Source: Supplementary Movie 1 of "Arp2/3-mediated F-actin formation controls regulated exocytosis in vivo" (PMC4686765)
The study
The authors use late third-instar Drosophila larval salivary glands, whose cells hold large mucin-filled secretory granules (3-8 µm), to film regulated secretion live and test what the actin cytoskeleton does in it.

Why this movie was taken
It is the low-magnification, whole-tissue introduction to the system. A gland expressing Sgs3-GFP (green), a fluorescent version of a secreted mucin cargo, was dissected and cultured ex vivo, and the steroid hormone 20-hydroxyecdysone (20E) was added as the stimulus for secretion. There is no gene knockdown or inhibitor and no membrane or actin marker. Single panel, confocal; according to the matching figure, the distal tip of the gland is at the bottom, and the secretory cells face a central lumen with their apical side. The printed clock runs from 00:00:00 to 05:20:00, read as h:min:s (about 3.3 min per frame if evenly spaced). Whether clock zero is the moment of 20E addition is not stated. Scale bar 50 µm.

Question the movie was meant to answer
After 20E, where is the labelled cargo over time, and does the shape of the gland or its lumen change?

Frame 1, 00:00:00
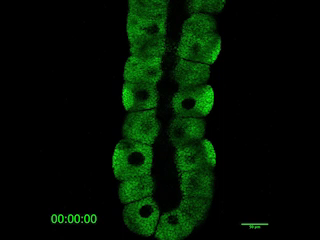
The larval salivary gland is a blind-ended tube, one layer of giant polyploid secretory cells around a central lumen. These cells make glue mucins such as Sgs3 and pack them into large granules. In the animal, an ecdysone rise late in larval life makes the granules fuse with the apical membrane and empty into the lumen, and the glue is later expelled to fix the pupal case to a surface. In other work an actomyosin coat squeezes out the viscous cargo; whether the granule membrane then merges with the apical surface or is held back in a crumpled, sequestered form has been argued both ways, with later work favouring sequestration (PMC10501449). Here 20E supplies the hormonal signal, and Sgs3-GFP shows whether cargo moves from cells to lumen and whether the tube changes shape.

For now the gland is loaded, with little or no release. Sgs3-GFP fills the cytoplasm with a fine grain, consistent with packed granules not individually resolved here, and is excluded from the large round nuclei. The lumen is essentially dark, a slot widening to roughly 45 µm near the distal tip, so it is already open without detectable labelled glue. Several cells are brighter along their outer, basal side; this may reflect denser cargo there, or simply optical depth, since the signal cannot separate granules from cargo still in the ER.

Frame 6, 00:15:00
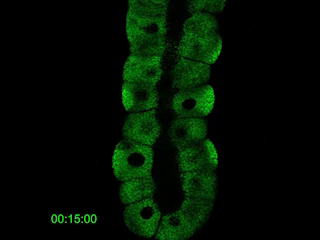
The gland is still holding its glue. Fifteen minutes on, Sgs3-GFP remains in the cytoplasm and the distal lumen is as dark as before, so no bulk exocytosis is detectable. A lag would fit how 20E works: in other studies it acts through the nuclear receptor EcR/USP and a transcriptional cascade, and cultured glands release Sgs3-GFP over the first 4 hours after 20E (PMC10038153), although the hormone's timing relative to this clock is unknown. Sparse specks in the narrower proximal lumen were there at the start and are probably apical cytoplasm grazing the optical section rather than new release.

The cells dim by roughly 10-20% without any gain in the lumen, so secretion is not the cause. Bleaching or a focus change could do it, but so could biology: before puparium formation, maturing glue granules acidify and quench their Sgs3-GFP (PMC9813115), and this movie reports no pH. The distal lumen is perhaps a few micrometres wider, as one wall has shifted outward with its nuclei. Unlabelled fluid could be entering, but settling of the explant would look the same.

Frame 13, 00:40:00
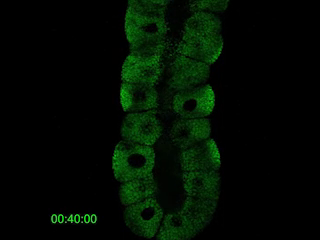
The gland has probably begun to release glue, though only a trace. A faint, even haze of Sgs3-GFP now fills the distal lumen, which was black at 15 minutes; it becomes discernible at about 30-35 minutes and strengthens by 40. Because the surrounding cells dim over the same period, a brightness gain cannot explain it, although out-of-focus light could contribute. A diffuse signal would fit the first few granules fusing apically and their mucin spreading into luminal fluid, but individual fusions are not resolved here.

The cells still hold nearly all their cargo: every cell keeps its granular cytoplasm, and none empties. Their dimming is tissue-wide, so bleaching, focal drift or acid quenching of Sgs3-GFP in maturing granules remain likelier causes than secretion.

The distal lumen has barely widened further, but the explant is not simply sliding. The large distal cell keeps its basal edge fixed while its apical face edges about 4 µm into the lumen, and the opposite wall moves outward by a similar amount. The gland is therefore broadening slightly on one side while that cell begins to bulge; why it bulges is not reported here.

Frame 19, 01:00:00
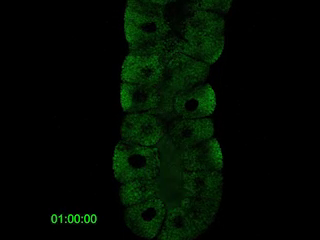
The gland is now clearly secreting. Sgs3-GFP brightens as an even haze throughout the distal lumen, slowly until about 50 minutes and then faster, while the cells keep dimming. This strengthens the earlier reading of release. A similar haze now fills the once-dark narrow lumen further proximally, though bulging apical cytoplasm in the section may contribute. Single fusions remain unresolved.

The cells still hold most of their cargo, but the dimming is no longer uniform: several, including the large distal wall cell, lose more signal apically than basally. That fits granules nearest the lumen emptying first, so uniform bleaching or focus drift is no longer a sufficient explanation; acid quenching in maturing granules could still account for part of the loss.

The distal lumen narrows rather than swells. One large wall cell pushes its apical face several micrometres further inward while its nucleus and basal edge stay put, which argues against simple drift. Granule membrane joining the apical surface might enlarge it, but in other work that membrane is largely sequestered (PMC10501449), so the cause of the bulge is open. The opposite wall shifts outward, so the gland broadens a little.

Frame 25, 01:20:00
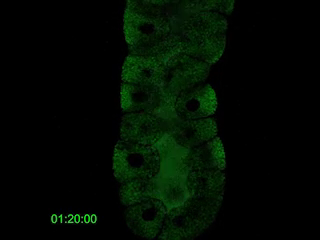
The gland has moved from a trickle to bulk secretion. Sgs3-GFP in the distal lumen slightly more than doubles over these twenty minutes, continuing the fast rise that began at about 00:50, and now exceeds the neighbouring apical cytoplasm; the narrow proximal lumen also doubles its signal. Brightness overstates the amount moved: in a close-up movie from this study, granules brighten within seconds of fusing, probably because the glue leaves an acidic interior that quenches GFP (PMC9813115), and they empty in about a minute and a half, too fast to catch in images taken every five minutes.

The reciprocal loss is mainly apical: several wall cells now have dim, sparsely speckled cytoplasm facing the lumen, yet keep bright basal caps. This supports granules emptying from the lumen outward. Small dark gaps near the large wall cell's apical edge might be emptied granule compartments, but without a membrane marker this is a guess.

The lumen now widens, reversing its earlier narrowing, by roughly a quarter. The wall opposite the large cell retreats at its apical face more than its basal edge moves out, so its cells thin as the gland broadens slightly. Accumulating mucin, probably hydrating and drawing in water, could be distending the tube. A dimmer distal patch in the lumen is probably out-of-plane tissue or incompletely mixed fluid.

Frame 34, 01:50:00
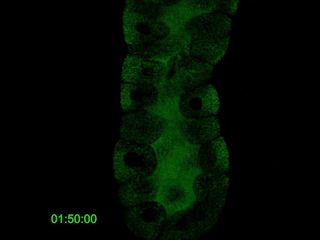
The gland is in full secretion, and its stored glue is becoming the contents of one continuous, swelling lumen. The distal lumen widens by about 40%, steadily rather than in a jump, and the neck above it, still blocked by dim tissue at 01:20, fills with Sgs3-GFP from about 01:40. The proximal lumen opens too. The gland's outer width grows only a few percent, so the lumen gains mostly as cells thin: apical faces retreat, including that of the large wall cell that earlier bulged inward. Granule discharge and hydrating mucin probably both contribute; a small focal shift cannot easily explain opening at several levels.

Luminal signal levels off distally after about 01:40, but in an expanding space that can still mean ongoing release. Proximally it keeps climbing and more than doubles over the half hour, so the proximal lumen fills later, either because its cells release later or because distal glue reaches it through the newly opened neck. Cytoplasm facing the lumen darkens further, while basal caps fade yet persist, so emptying remains incomplete.

The round dim patch in the distal lumen stays put for thirty minutes, making poorly mixed fluid unlikely; it is probably a wall cell beneath the section.

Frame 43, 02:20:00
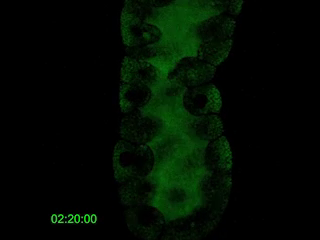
The gland keeps discharging glue, and expansion now extends strongly into its proximal half. The proximal lumen widens by roughly half while the gland there broadens only about 5%; the distal lumen gains less, perhaps a fifth. Distal Sgs3-GFP holds roughly steady despite the larger space, and proximal signal rises by more than a third to match it, so total luminal cargo has probably risen, although fluid entry must also contribute to the volume.

The wall cells give up depth as they empty. In the large distal wall cell and a cell on the opposite wall, nuclei shift outward in opposite directions, which whole-gland drift cannot explain; loss of basal cargo and luminal pressure could both do this. Their basal caps shrink into a coarser, gap-riddled mosaic, consistent with the last granule reserves being drawn down, though emptying is still uneven between cells.

A large Sgs3-GFP body, at first two-lobed, appears beside a proximal cell's nucleus by 02:20. It could be an enlarged or fused granule, but one section cannot exclude a pocket continuous with the lumen.

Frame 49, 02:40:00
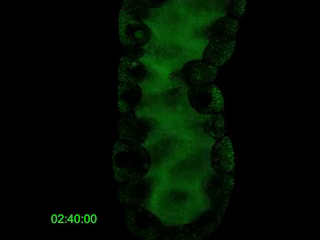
The gland keeps turning stored glue into luminal volume, and its cells are thinning along the whole visible tube. The middle and proximal lumen widen by roughly 30-50%, the distal lumen by 10-20%, yet the gland's outer width grows only about 4%. Luminal Sgs3-GFP stays roughly constant in this larger space, so release has probably continued, with fluid entering alongside.

The apical faces retreat steadily. One proximal cell that narrowed the lumen with a pointed apical end now looks shorter and rounder, though out-of-focus tissue remains where its tip was. Luminal glue also reaches further outward in wedges between neighbouring cells, as expected if cell-cell borders yield to a distending lumen. The remaining basal caps narrow, but a few still hold bright granular cargo.

The large Sgs3-GFP body becomes a single round profile, nears luminal brightness at about 02:30, and moves outward with its cell; by 02:40 it is already dimming. Lasting about twenty minutes, it outlives an ordinary fusing granule, which empties in a minute or two in a close-up movie from this study. Near-luminal brightness fits glue no longer held in an unfused acidic granule, favouring a compound fused granule or luminal pocket.

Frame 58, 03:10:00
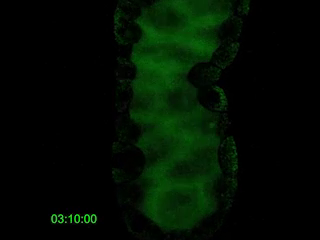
The gland is approaching the end of its glue supply, yet its lumen keeps swelling. The mid-gland lumen widens by roughly 40% and the distal lumen by about 20-30%, while outer width grows only 3-5%, so cell thinning still provides most of the room. Luminal Sgs3-GFP dims slightly, suggesting that fluid now dilutes the cargo about as fast as granules add it, though bleaching could contribute.

Several wall cells have lost most of their labelled cytoplasm. One distal wall cell thins to a narrow strip; the large cell opposite keeps cargo mainly at its basal corners, and the brightest remaining cap, in mid-gland, shrinks to a crescent. With wedges between cells broadening, the luminal border becomes smoother, and the rounded bulges that remain are probably set partly by the giant nuclei.

The large Sgs3-GFP body fades sharply by 02:45, then lingers only faintly. It may have discharged or left the section; no luminal burst distinguishes these.

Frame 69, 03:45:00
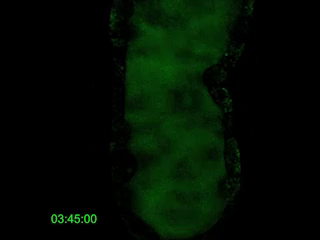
The gland's cells are nearly spent, and the tube is passing from emptying to stretching. The mid-gland lumen widens by about 40% and the distal lumen by about 20%, while outer width grows only some 4-7%. Luminal Sgs3-GFP dims more clearly than before, so fluid entry now probably outpaces cargo delivery, although bleaching would also lower the signal.

The mid-gland cells along one wall lose their separate bulges by about 03:25 and form a thin, nearly straight lining. Opposite them, the two most protruding cells retreat steadily; one flattens against the wall and its bright basal crescent breaks into scattered specks, fitting discharge of its last granules. Emptying cells have less volume to resist luminal pressure. Their apical surfaces must spread, either by unfolding or by adding membrane; other work finds that spent granule membrane is mostly sequestered rather than merged (PMC10501449), and neither pressure nor membrane is measured here. Flattening remains uneven: the large distal cell still bulges, and the cell across from it keeps some basal cargo. The lumen also extends further into the distal tip as the cells there thin.

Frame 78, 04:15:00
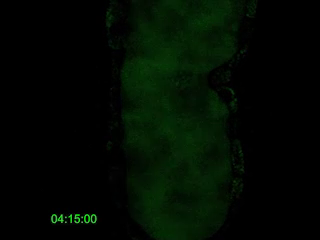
The gland is now mostly stretching, with little new secretion visible. The lumen widens by about 12% at mid-gland and nearly 20% distally, against 4-5% for the outer width. Sgs3-GFP in the lumen dims markedly. If the tube expands similarly in depth, dilution by incoming fluid with little fresh cargo could explain much of this, but residual cell signal also fades, so bleaching or a focal change probably contributes.

The large distal cell finally loses its apical bulge, mostly by about 04:05, and joins a thin, nearly straight lining. The cell opposite narrows slightly but keeps speckled basal cargo, so emptying remains incomplete. The two protruding cells further up move outward with their wall yet keep their bulges, perhaps because their giant nuclei resist flattening.

By 04:15, fine granular signal appears within a dim luminal patch, which supports reading such patches as wall cells above or below the section. The lumen's distal end also pushes beyond the field.

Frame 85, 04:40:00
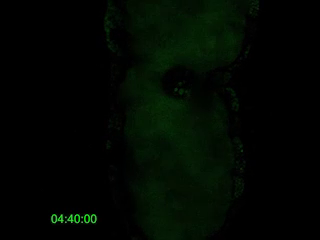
The gland's swelling has nearly levelled off, and some cells still hold unreleased glue. Outer width and the mid-gland lumen barely change. The proximal lumen gains roughly 7%, while part of the distal luminal border blurs inward. Luminal Sgs3-GFP keeps dimming, so any remaining secretion does not visibly offset dilution, bleaching or a shift in section depth.

The cell glimpsed at 04:15 now comes into section as a rounded, mostly unlabelled bulge surrounded by luminal glue. It grows and sharpens steadily, especially after 04:20, and its fine specks resolve into a few round Sgs3-GFP bodies. These are probably large granules beside a nucleus or emptied cytoplasm. Several persist for at least ten minutes, showing that discharge is still incomplete.

This strengthens the reading of dim luminal patches as out-of-plane wall cells. The cell could be bulging inward, but the blurring of other borders makes tilt or focal drift more likely, so the apparent distal narrowing need not mean the lumen is shrinking.

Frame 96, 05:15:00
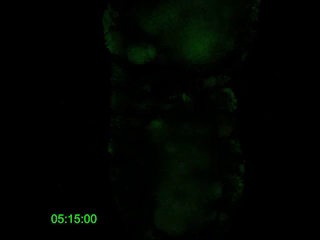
The gland shows no clear new secretion, and wall tissue now replaces much of the lumen in the section. Dark, weakly labelled tissue spreads from the rounded cell across mid-gland, separating proximal and distal Sgs3-GFP pools by about 05:00, then encroaches faster on the distal pool, leaving a wall there tens of micrometres thick. The side edges and the mid-gland basal crescent stay within a few micrometres, so the tube is not collapsing sideways. Three readings remain: the section has tilted or drifted into the wall; the tube is flattening in depth as glue or fluid leaks away; or the cells are bulging inward again. Drift is plausible because spent cells would have to thicken greatly to fill the lumen, but in a round tube a section moving toward the wall should also narrow its outline, so it is not proven. The proximal pool brightens locally, so bleaching alone cannot explain the distal loss.

Rounded Sgs3-GFP pockets appear within this tissue, clearest by 05:10-05:15. They are probably luminal glue in clefts between domed cells, though large intracellular compartments cannot be excluded. The rounded cell's granules blur away by about 05:00, which is not evidence of discharge. A compact bright spot with a thin tail lies near their former place around 05:10 and fades again; it may be glue in a narrow cleft. Basal specks persist in several cells, so emptying remains incomplete.

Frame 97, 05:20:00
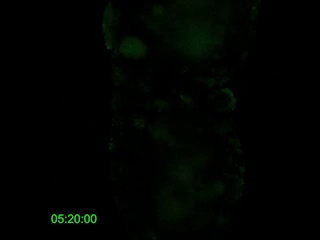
The gland shows no new phase of secretion in these last five minutes; domed wall cells fill still more of the optical section. The distal Sgs3-GFP pool dims and fragments, and the proximal pool now fades too, yet the outer edges hold their position. Sideways collapse of the tube is therefore excluded, but one section cannot tell continued tilt or focal drift from flattening in depth, leakage or slow contraction.

The two-lobed Sgs3-GFP pocket near one proximal wall becomes a single smooth oval and lies closer to the basal side. At about a fifth of the gland's width, it is far too large for one 3–8 µm granule, which favours luminal glue in a cleft between cells.

Several cells keep speckled basal cargo, including a mid-gland crescent, so emptying ends incomplete. Overall, stored glue moved into a lumen that widened mainly as its cells thinned; these final frames cannot show whether that widening persists.

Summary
The larval salivary gland is a blind tube of giant secretory cells that store Sgs3 glue in large granules and, under ecdysone control, discharge it apically into a central lumen. At 00:00 the cells hold the cargo around a dark, narrow lumen. They dim before any release is visible, through bleaching, focal change or acid quenching of GFP in maturing granules (PMC9813115). A luminal haze appears at about 00:30–00:35, rises fast from about 00:50 and is clear by 01:00. Cytoplasm facing the lumen dims first, while basal caps lag. From 01:20 to 04:15 the lumen widens progressively: distally it goes from about 45 µm at the start to nearly 200 µm, while the gland's outer width grows only about 30–40%. The cells thin from bulging blocks into a narrow, uneven lining. Luminal Sgs3-GFP plateaus after about 01:40 distally and 02:20 proximally, then dims from about 03:10, probably through dilution plus bleaching or focal change. Swelling nearly levels off by 04:40. Afterward, wall tissue fills the section and obscures the lumen, through tilt, drift, flattening in depth or inward bulging. Some basal cargo remains at 05:20. Individual fusions and actin were not visible.

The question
The movie answers the question clearly up to about 04:15 and only partly afterward. Sgs3-GFP is in the cells at 00:00, begins entering the lumen at about 00:30–00:35, and its signal is mainly luminal by 02:40, with residual basal cargo. The lumen widens about fourfold distally by 04:15, while the gland broadens modestly and its cells thin. From 04:40 to 05:20 the lumen is hidden or shrinking, so final lumen size and cargo distribution are uncertain. Brightness cannot give a cargo budget: the signal fades, and glue brightens as granules fuse, as a close-up movie from this study shows. With no unstimulated gland and an unstated 20E time, this movie alone cannot prove that 20E caused the response or give its true lag.

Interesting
1. Cells lose signal apically before basally and at different rates, with basal caps lasting hours. Distance from the apical membrane may limit release, basal granules may mature later, or acid quenching may differ with depth. I am fairly confident of the pattern, not the cause. Tracking granules in 3D with membrane, pH and maturation markers would test it.

2. The lumen seems to gain more volume than the cells lose: for a round tube, the measured widths imply total cross-section rising by roughly 70–100%. Hydrating mucin or ion transport could draw in water. My confidence is moderate, since the gland may flatten or the section may shift. Volumetric imaging, altered osmolarity and ion-transport inhibition would test it.

3. A Sgs3-GFP body beside a proximal nucleus, two-lobed at 02:15–02:20 and then round and about 17 µm across, nears luminal brightness at about 02:30 and fades by 02:45. It exceeds one 3–8 µm granule and outlives a normal fusion, suggesting compound fusion or a luminal invagination. My confidence in either is low. Z-stacks with a membrane marker and a luminal dye would separate them.

